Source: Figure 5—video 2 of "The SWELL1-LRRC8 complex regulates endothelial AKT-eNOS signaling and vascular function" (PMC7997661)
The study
The authors ask whether LRRC8A, a component of the volume-regulated anion channel, has a role in how endothelial cells signal and respond to mechanical stimuli. They lower LRRC8A in cultured human umbilical vein endothelial cells (HUVECs) and also use mice lacking it in endothelium.

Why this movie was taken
It is one of two control movies in the shear-flow experiment, to be compared with two movies of cells given siRNA against LRRC8A. These HUVECs received a non-targeting siRNA (siScr), so LRRC8A was not targeted. They were grown in a flow-chamber slide and exposed to constant laminar flow at 15 dynes/cm2, from left to right, for 24 h. Single bright-field panel, no fluorescent marker. Images were taken every 20 min; the printed counter runs from Timepoint 1 to Timepoint 73, and many file frames are repeats. The scale bar label is small and appears to read 275 µm. How this movie differs from the other control is not stated.

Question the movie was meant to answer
What, if anything, happens to the shape, orientation and position of control endothelial cells during 24 h of laminar flow?

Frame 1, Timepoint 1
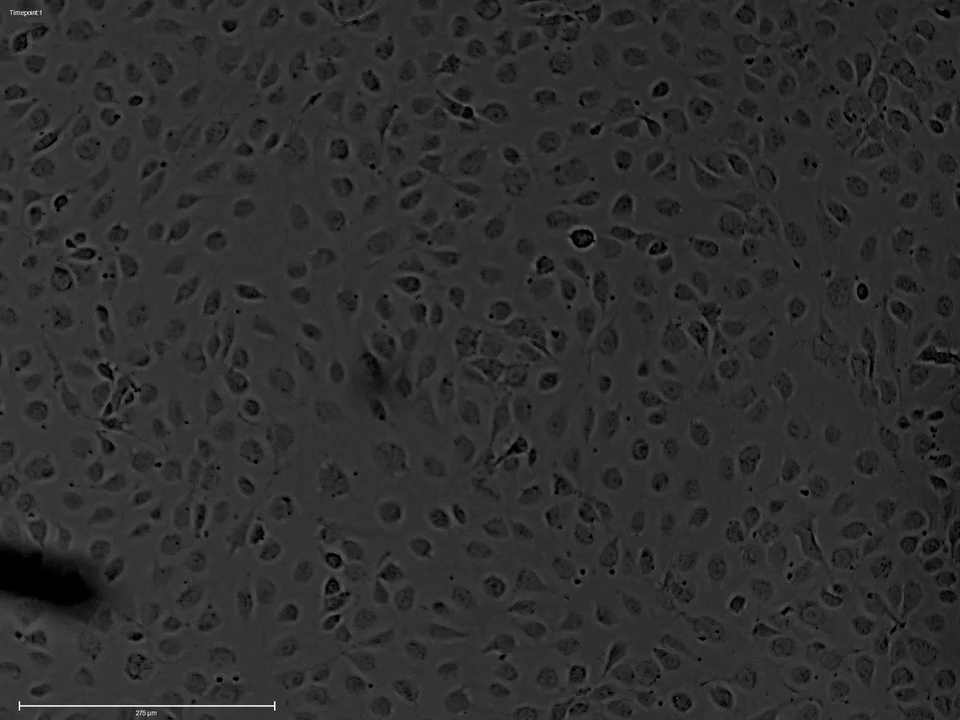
These are human umbilical vein endothelial cells growing as a single layer, the cell type that lines vessels and feels blood drag on its upper surface. In other endothelial work, shear is sensed by a junctional complex of PECAM-1, VE-cadherin and VEGFR2, together with integrins, the glycocalyx and channels such as Piezo1. Signalling through AKT, eNOS and Rho-family GTPases then rebuilds actin and adhesions, and over many hours cells usually lengthen and line up with flow. LRRC8A, an essential subunit of the volume-regulated anion channel, is not targeted here, so this movie tests what control cells do under 15 dynes/cm2.

At the start the layer has no common axis. Most cell bodies are rounded, oval or short spindles, and the longer ones point along, across and oblique to the coming flow, which is what a culture without a flow history should look like. Bright-field contrast comes mainly from the thick region around each nucleus, so the bare-looking spaces are probably covered by thin, spread cytoplasm, and borders cannot be judged. A few compact, bright-rimmed cells may be dividing or loosening, and small clusters of dark, shrunken cells look stressed or dying.

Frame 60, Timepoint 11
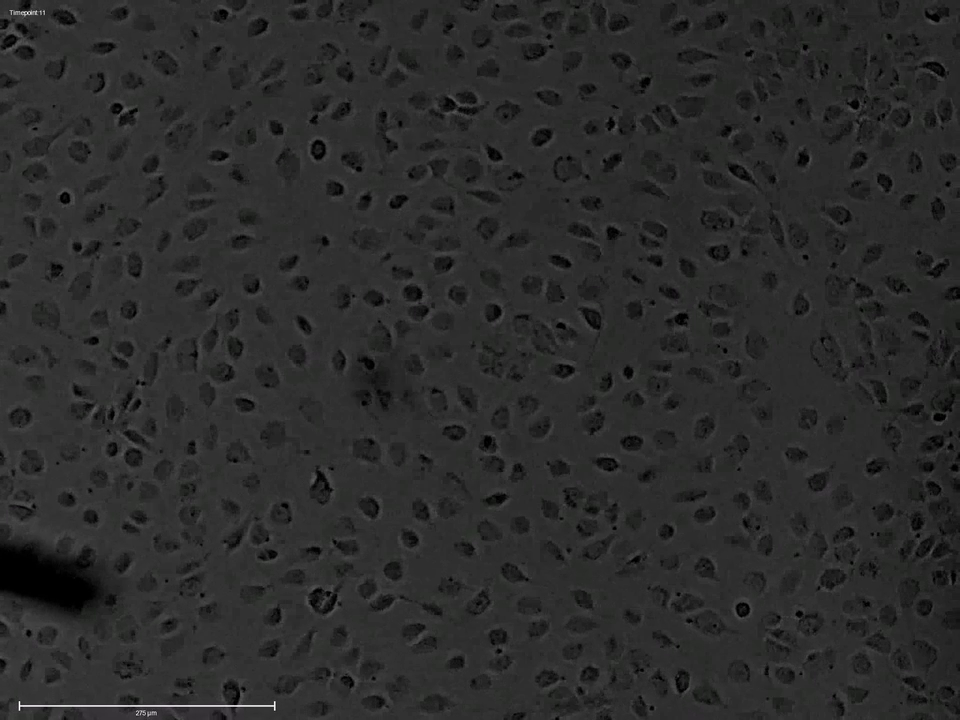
In the first 3 h 20 min the endothelial cells loosen their old arrangement and begin, weakly, to turn toward the flow before they lengthen. Bodies are no longer than at the start, about 1.6 times as long as wide, but about 43% of those with a clear long axis now lie within 30° of the flow, against 28% at the start and a third by chance. Most still look oval or polygonal, so there is no obvious common axis. In other endothelial work, Rho-family signalling under new shear dismantles existing actin polarity before stress fibres and adhesions realign, and this reshuffling probably belongs to that phase.

Movement already leans upstream: about half the cells shift more than 5 µm against the flow and about a sixth shift that far with it, with a median near 6 µm.

Weakly attached cells are also disappearing. The brightest-rimmed cell and a blebbed clump beside it are gone within about an hour, and a tapered cell in the central cluster rounds up near Timepoint 7 and is then lost from view. No daughter pair appears where they stood, so flow probably swept them away. The rest of the layer stays attached.

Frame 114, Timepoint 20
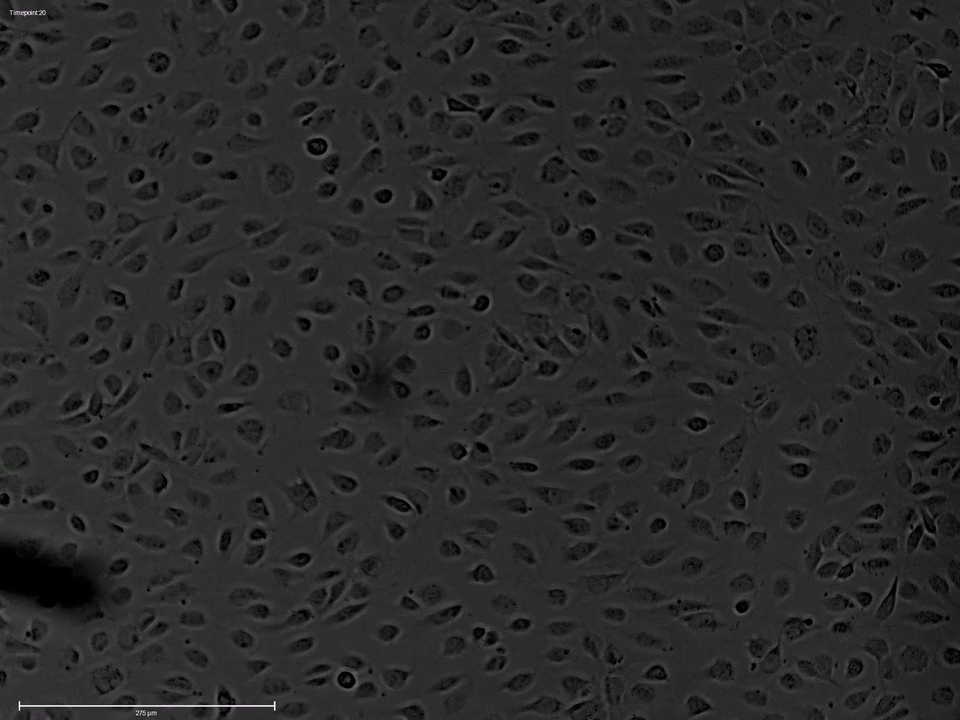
The endothelial cells are beginning to polarise along the flow, in shape and in movement, about 6 h 20 min in. Many oval or polygonal bodies have become spindles with tapered ends, most clearly in the lower central layer. About 59% of bodies with a clear long axis now lie within 30° of the flow, and the bodies have narrowed to about 1.9 times as long as wide; sharper contrast reveals more tails but does not explain the turning. Alignment is partial: rounded cells and spindles across the flow persist, especially toward the upstream and downstream sides. Underneath, actin is probably being rebuilt into flow-parallel stress fibres with adhesions stabilised at the cell ends, though neither is visible here.

The cells also share a direction. Nearly three quarters move more than 5 µm upstream over these 3 h, under a tenth move that far downstream, and the median is about 12 µm.

The layer is still proliferating. Below the centre, a cell rounds up, shows a dark bar resembling a metaphase plate, and is replaced by two small adjacent bodies, so division explains at least some rounded cells.

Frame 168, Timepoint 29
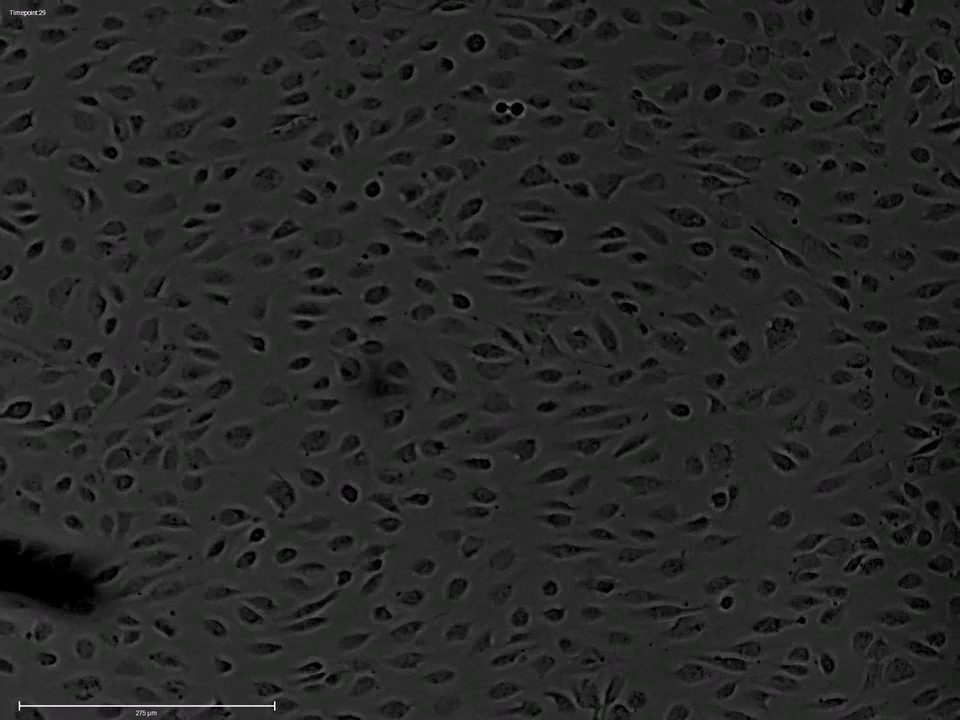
The endothelial cells are now crawling upstream, against the flow, as alignment spreads. By 9 h 20 min about three quarters of bodies with a clear long axis lie within 30° of the flow; the central layer leads, and the upstream and downstream sides both lag a little. Nearly four fifths of the cells shift more than 5 µm upstream in 3 h, with a median near 18 µm. A compact dark cell among them stays put, so stage drift does not explain it. In other confluent endothelial cells, shear at this level moves the Golgi and centrosome upstream of the nucleus (PMC3798183); protrusion and new adhesions probably form on that side here.

Division continues alongside this. Two bright-rimmed rounded cells each become a pair early on. Below the centre, two more swell into round cells and give way to pairs by the end, one pair along the flow and the other across it.

A third bright pair has a different origin: two dark, contracted, touching cells in the upper layer bleb and round up without a visible plate, then stay as shrunken balls for over 2 h. They are probably dying or loosely attached cells, not daughters.

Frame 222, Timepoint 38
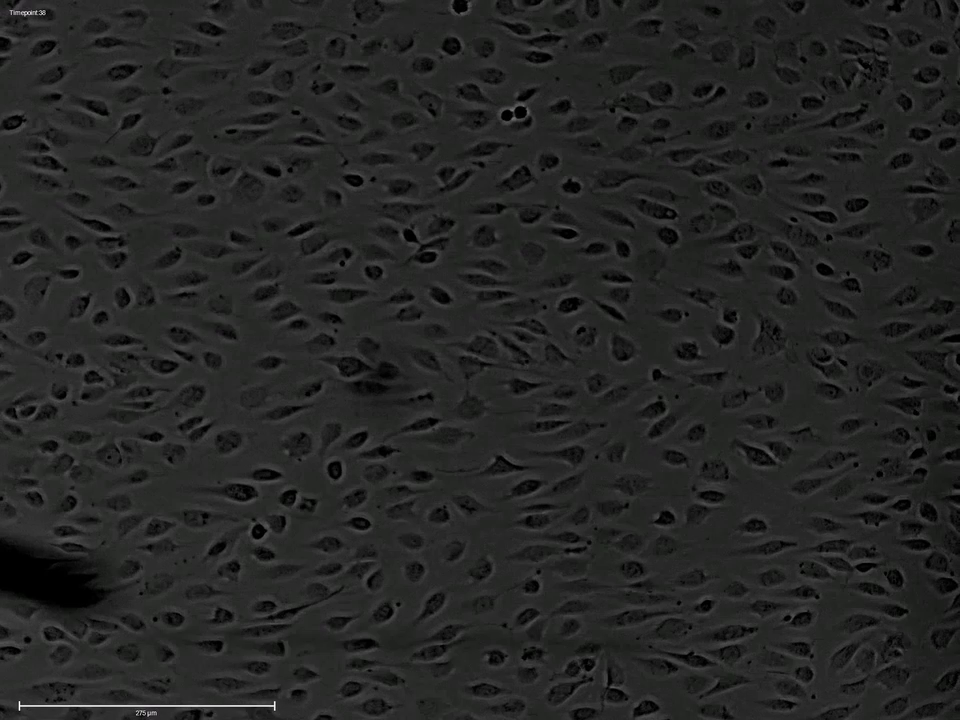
The endothelial cells reach near-uniform alignment by 12 h 20 min and crawl upstream faster. About 84% of bodies with a clear long axis lie within 30° of the flow, with little difference between the upstream, central and downstream layer, although many bodies are still short ovals. The median cell moves about 21 µm upstream in 3 h. One large cell upstream of and below the centre links reshaping to movement: it starts upright and angular, widens toward the upstream side, then becomes a flow-parallel spindle about 45 µm farther upstream. A compact rounded cell near it travels even farther, roughly 65 µm, and a neighbour nestles against it on the way. The compact dark cell nearby still barely moves, so speed differs between cells. Probably Rac-driven protrusion and new adhesions lead upstream while RhoA-driven contraction retracts the rear; neither is visible here.

Proliferation continues: a cell near the layer's lower edge rounds up, then gives way to a pair within about an hour. The older shrunken pair in the upper layer has not spread after another 3 h, which fits dying or loosely attached cells.

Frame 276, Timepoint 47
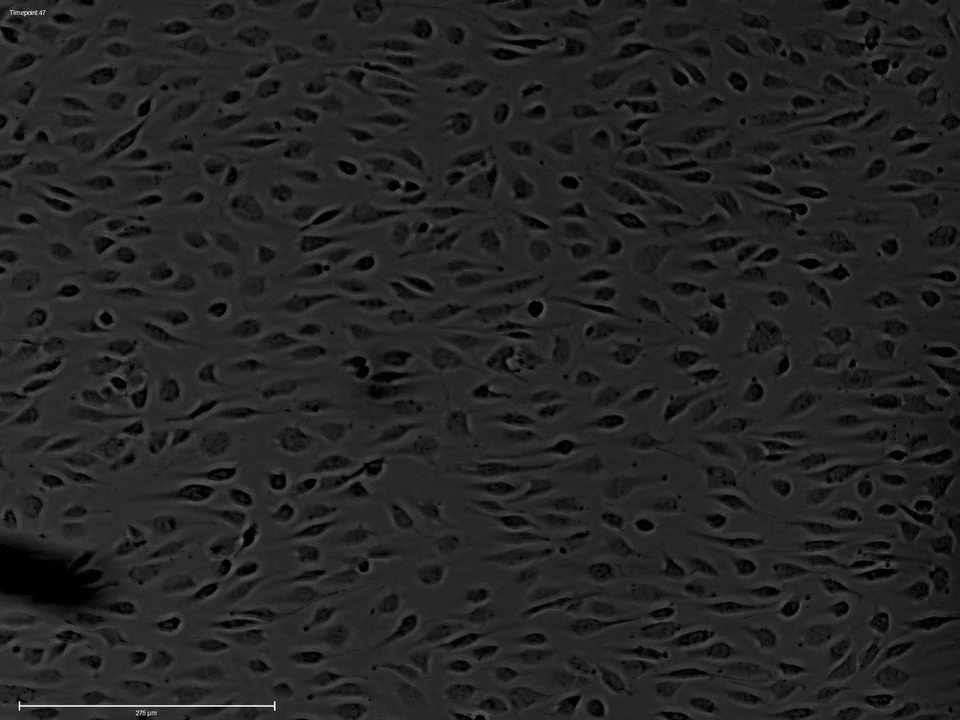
The endothelial cells hold the flow axis they have reached and now mainly lengthen along it, while still migrating and dividing. By 15 h 20 min the share of bodies within 30° of the flow is unchanged at about 84%, while bodies keep getting slimmer and tapered; oblique and rounded cells persist. Direction is therefore set before the cells finish elongating. Most cells continue upstream, with a median near 19 µm in 3 h. A large spindle crawls steadily about 45 µm, with a thin process ahead of its nucleus, while a broad flat neighbour moves only about 5 µm. Probably their adhesion and contractility differ, though neither is visible.

Mitosis briefly interrupts this polarity. In three places, near the centre, above it and downstream, a cell rounds up and becomes a pair. The downstream pair has flattened by the end, while the others are still small, dark and rounded. Daughters must rebuild their adhesions and polarity.

The shrunken bright pair in the upper layer vanishes within 20 min near the end, after more than 7 h without spreading, and leaves the underlying cell in place. Flow probably swept off cells that were dying or already loose.

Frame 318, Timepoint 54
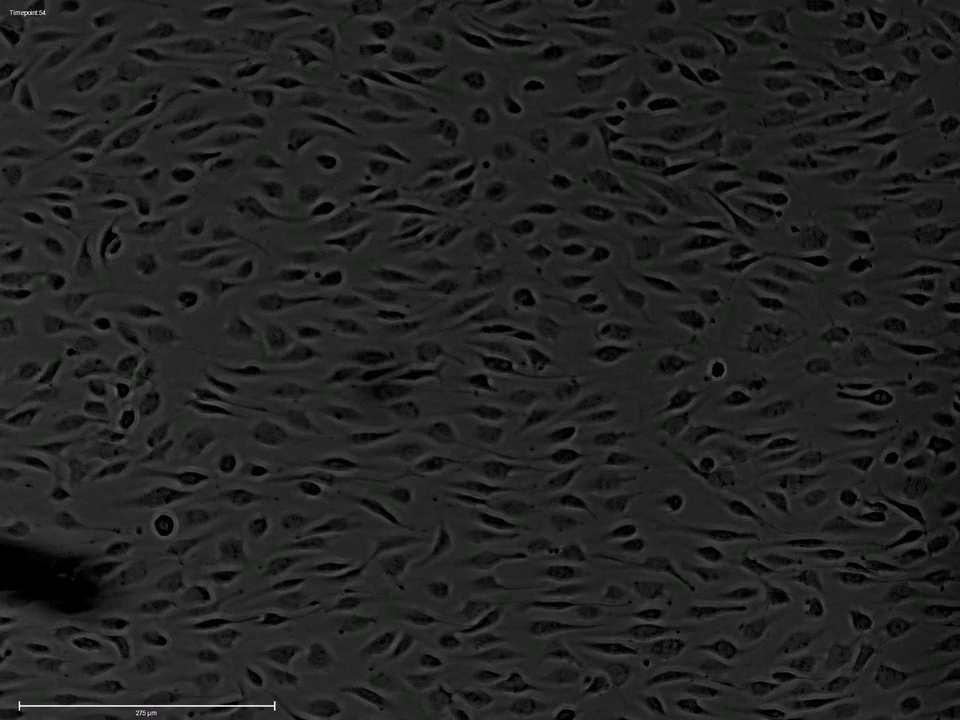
The endothelial cells are consolidating flow alignment and still crawling upstream at 17 h 40 min, but local contacts seem able to override the flow cue. Flow-parallel spindles now occupy much of the centre and lower downstream layer, with ovals and oblique cells still mixed in. Just above the dark patch at the upstream edge, a large spindle advances about 35 µm upstream, and a compact rounded neighbour about 50 µm. Cells therefore need not be elongated to migrate, so shape and front-rear polarity may be partly separate responses.

Two upstream groups resist alignment. One clustered group stays nearly in place with several cells upright, while several spindles gather into a parallel bundle just downstream of it. Above it, curved cells wrap against one another across the flow. Cell-cell adhesion or crowding probably competes with shear there.

Cells keep rounding up: a large one near the dark patch has a dark centre suggestive of mitosis, though no daughters are visible yet.

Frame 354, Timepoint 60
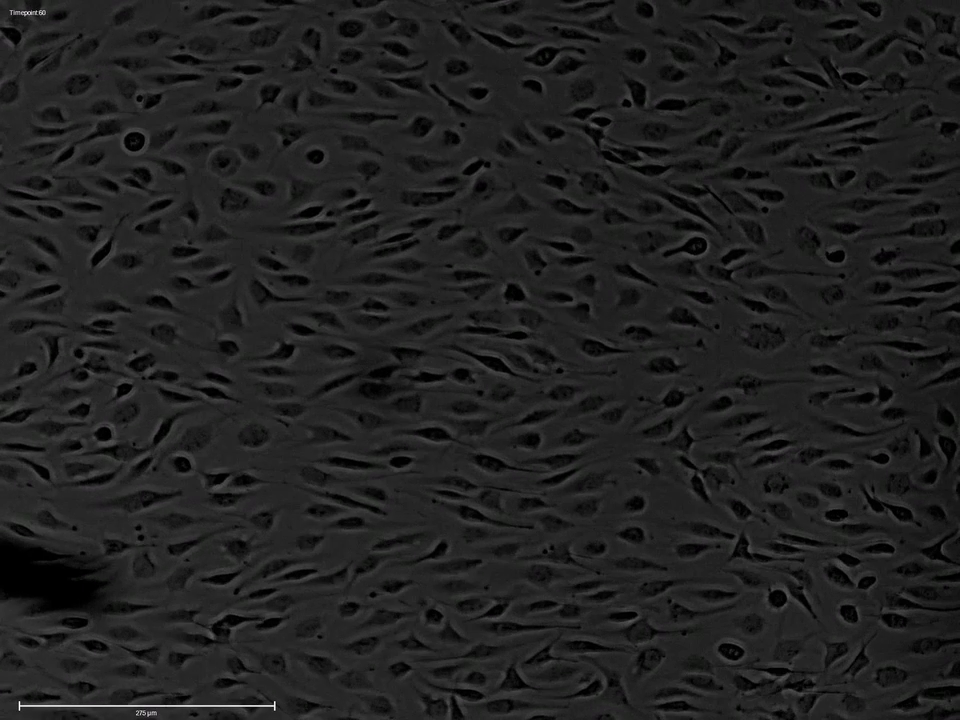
The endothelial cells keep lengthening and crawling upstream at 19 h 40 min within a stable flow axis, and the two upstream groups that resisted flow are beginning to yield. In the clustered group, several upright cells have separated or turned, although one small dark cell stays put. The parallel spindles just downstream advance toward it by roughly 30 µm. Above, the wrapped pair gives way to a single oblique spindle. Contacts therefore seem to delay alignment rather than block it, probably because junctions must be remodelled first. Upright and curved cells persist near the downstream and lower edges.

Motility still varies: a compact rounded cell travels about 45 µm upstream, a broad flat neighbour only about 15 µm.

Division continues within aligned areas. Beside that rounded cell, a flow-aligned spindle retracts and rounds up, and small, low bodies take its place within about an hour, probably daughters already respreading. The large rounded cell near the dark patch vanishes within 20 min and leaves no pair in its place, so detachment is more likely than division.

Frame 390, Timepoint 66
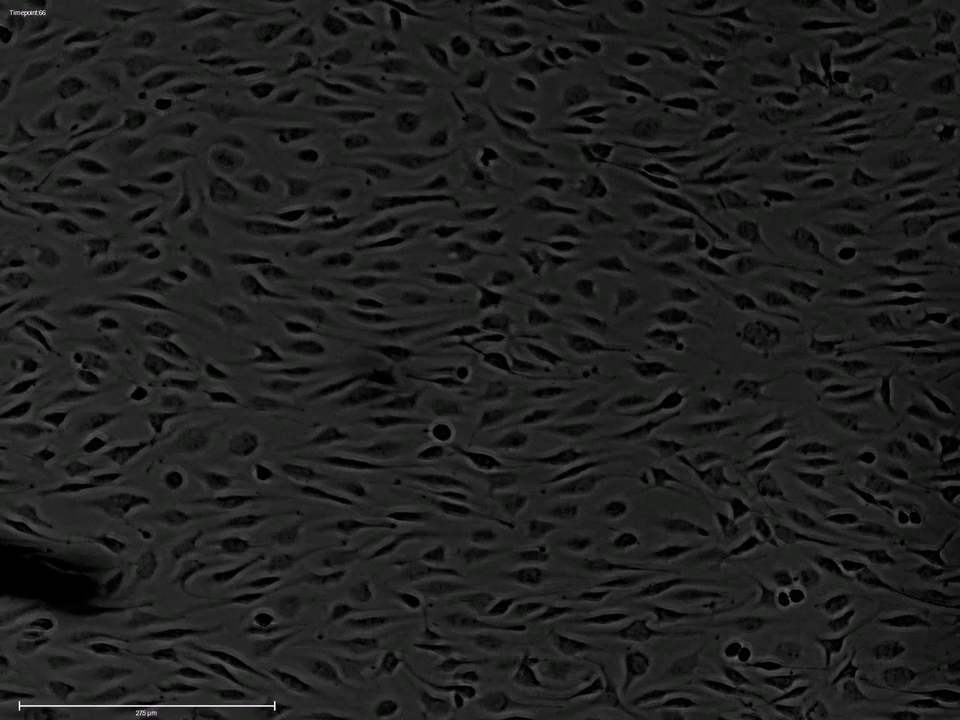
The endothelial cells hold their flow axis at 21 h 40 min and still lengthen slowly, but upstream migration is fading and division is the most conspicuous activity. A rounded cell with a trailing process downstream of the centre becomes a pair within about 40 min and mostly flattens by the end. Two large rounded cells near the lower downstream edge, round for well over an hour, and another farther up also give way to pairs. These daughter pairs separate roughly along the flow, so spindle orientation probably retains the mother's long-axis cue, although the sample is small. Near the centre, a flow-parallel spindle rounds up within about an hour, without daughters yet.

The median cell now moves only about 8 µm upstream in 2 h, or 4 µm/h, and the largest flat cells barely move. Since the flow is constant, the slowing probably reflects adaptation, such as stronger adhesion in fully elongated cells, though the cause is not visible.

In the former wrapped group upstream, the oblique spindle shortens into a compact cell rather than aligning. Upright cells persist downstream, so alignment remains incomplete.

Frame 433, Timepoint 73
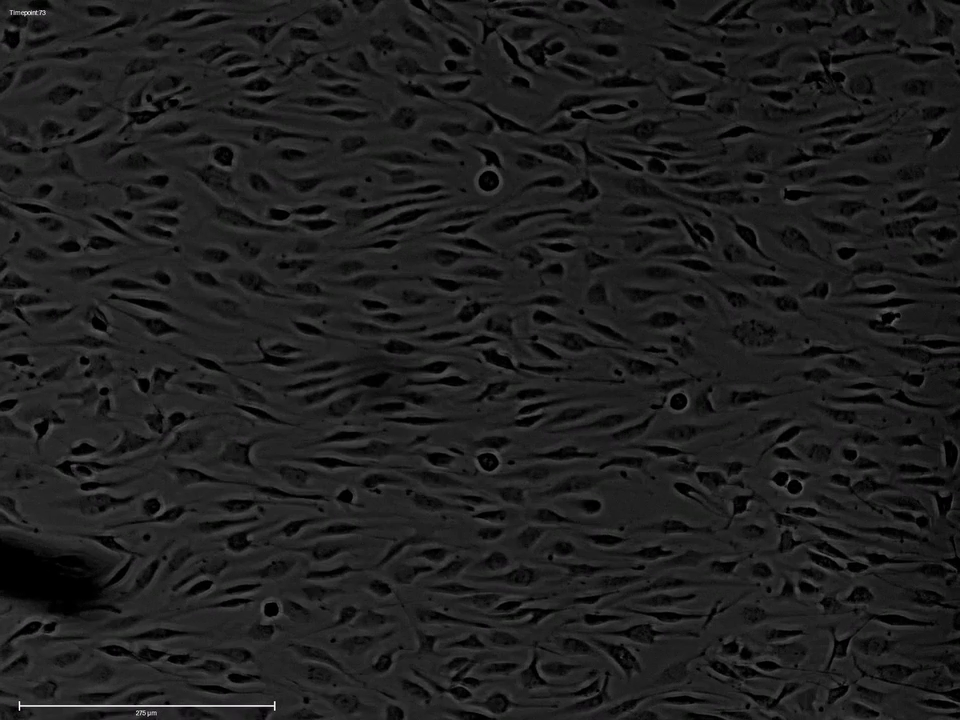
The endothelial cells finish 24 h of flow elongated and aligned, with migration nearly stopped and the layer still turning over. About 90% of bodies with a clear long axis lie within 30° of the flow, and bodies are now roughly three times as long as wide. The median cell moves only about 4 µm upstream in the last 2 h 20 min. Local order still improves upstream, where upright cells beside the former wrapped group give way to a stack of short, flow-parallel bodies, and a large flat cell above them rounds up, probably for mitosis. The clustered group below remains disordered and now includes shrunken, spiky cells with small fragments, suggesting stress or death. A broad flat cell nearby becomes angular with a concave downstream edge, probably as its rear contracts.

Downstream, an oval cell rounds up, stays round for over an hour, then becomes a pair by the last timepoint. The rounded cell near the centre disappears within 20 min without a clear daughter pair, so division and loss to flow are both possible; a neighbouring spindle then rounds up.

Control cells therefore elongate, align and migrate upstream, though incompletely; LRRC8A's role can be judged only against the knockdown movies.

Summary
Cultured endothelial cells turn the drag of flow into cell polarity. In other endothelial work, junctional, integrin and channel sensors drive Rho-GTPase signalling that rebuilds actin and adhesions; none of these is visible here. At the start (Timepoint 1), mostly oval cells had no common axis. Over the first 3 h 20 min they began to turn toward the flow without lengthening, and some loosely attached cells disappeared. By 6 h 20 min (Timepoint 20), tapered, flow-parallel spindles were forming, and most cells were moving upstream. Alignment was close to its final level across the whole layer by 12 h 20 min (Timepoint 38), when about 84% of elongated bodies lay within 30° of the flow. After that the cells mainly lengthened, from about 1.6 times as long as wide at the start to about three times at 24 h (Timepoint 73). Upstream movement peaked near 7 µm/h between Timepoints 29 and 38 and fell below 2 µm/h by the end. Upstream clusters resisted, probably because neighbour contacts competed with flow. Cells kept dividing while others rounded and were lost, and the number of cell bodies did not rise.

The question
The movie answers this clearly. Control cells change from oval, randomly oriented bodies at Timepoint 1 to long, tapered bodies mostly parallel to flow at Timepoint 73; Timepoints 20, 38 and 60 show intermediate stages. Most cells also move upstream, best seen between Timepoints 11 and 60, although speeds vary widely. Fixed debris and a fixed opaque object do not share the movement, so it is not stage drift. Alignment is incomplete, with upright, curved and rounded cells persisting. The other control movie shows the same sequence of turning, lengthening and upstream movement. There is no static control here, so time in culture could contribute, although alignment with the flow axis favours shear. The two knockdown movies also align, but less completely; they start with fewer cells, so the movies alone cannot separate a role of LRRC8A from an effect of density.

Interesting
1. Cells turn before they finish lengthening: orientation is nearly complete by 12 h 20 min, while elongation continues to 24 h. Turning and lengthening may be separately controlled steps. Confidence is high for the order, which both controls show, and low for the cause. Test by imaging labelled actin and paxillin live, and blocking RhoA or myosin before and after 12 h.

2. Cells migrate upstream for most of the day, then nearly stop although flow is constant. Body shape predicts speed poorly: rounded cells travel about as far as spindles, though some broad flat cells creep. Fully adapted cells may adhere more strongly, or lose upstream polarity. Confidence is high for the slowing, low for its cause. Test by tracking all cells with Golgi and adhesion markers, then reversing the flow.

3. Daughter pairs usually separate along the flow: 12 of 14 pairs measured lay within 45° of it. Spindles may inherit the mother's long axis, or daughters may be pulled by flow. Confidence is moderate for the bias, low for the cause, because early pairs came from rounder mothers and the sample is small. Test by imaging labelled histone and tubulin, comparing division angles under flow and static conditions.

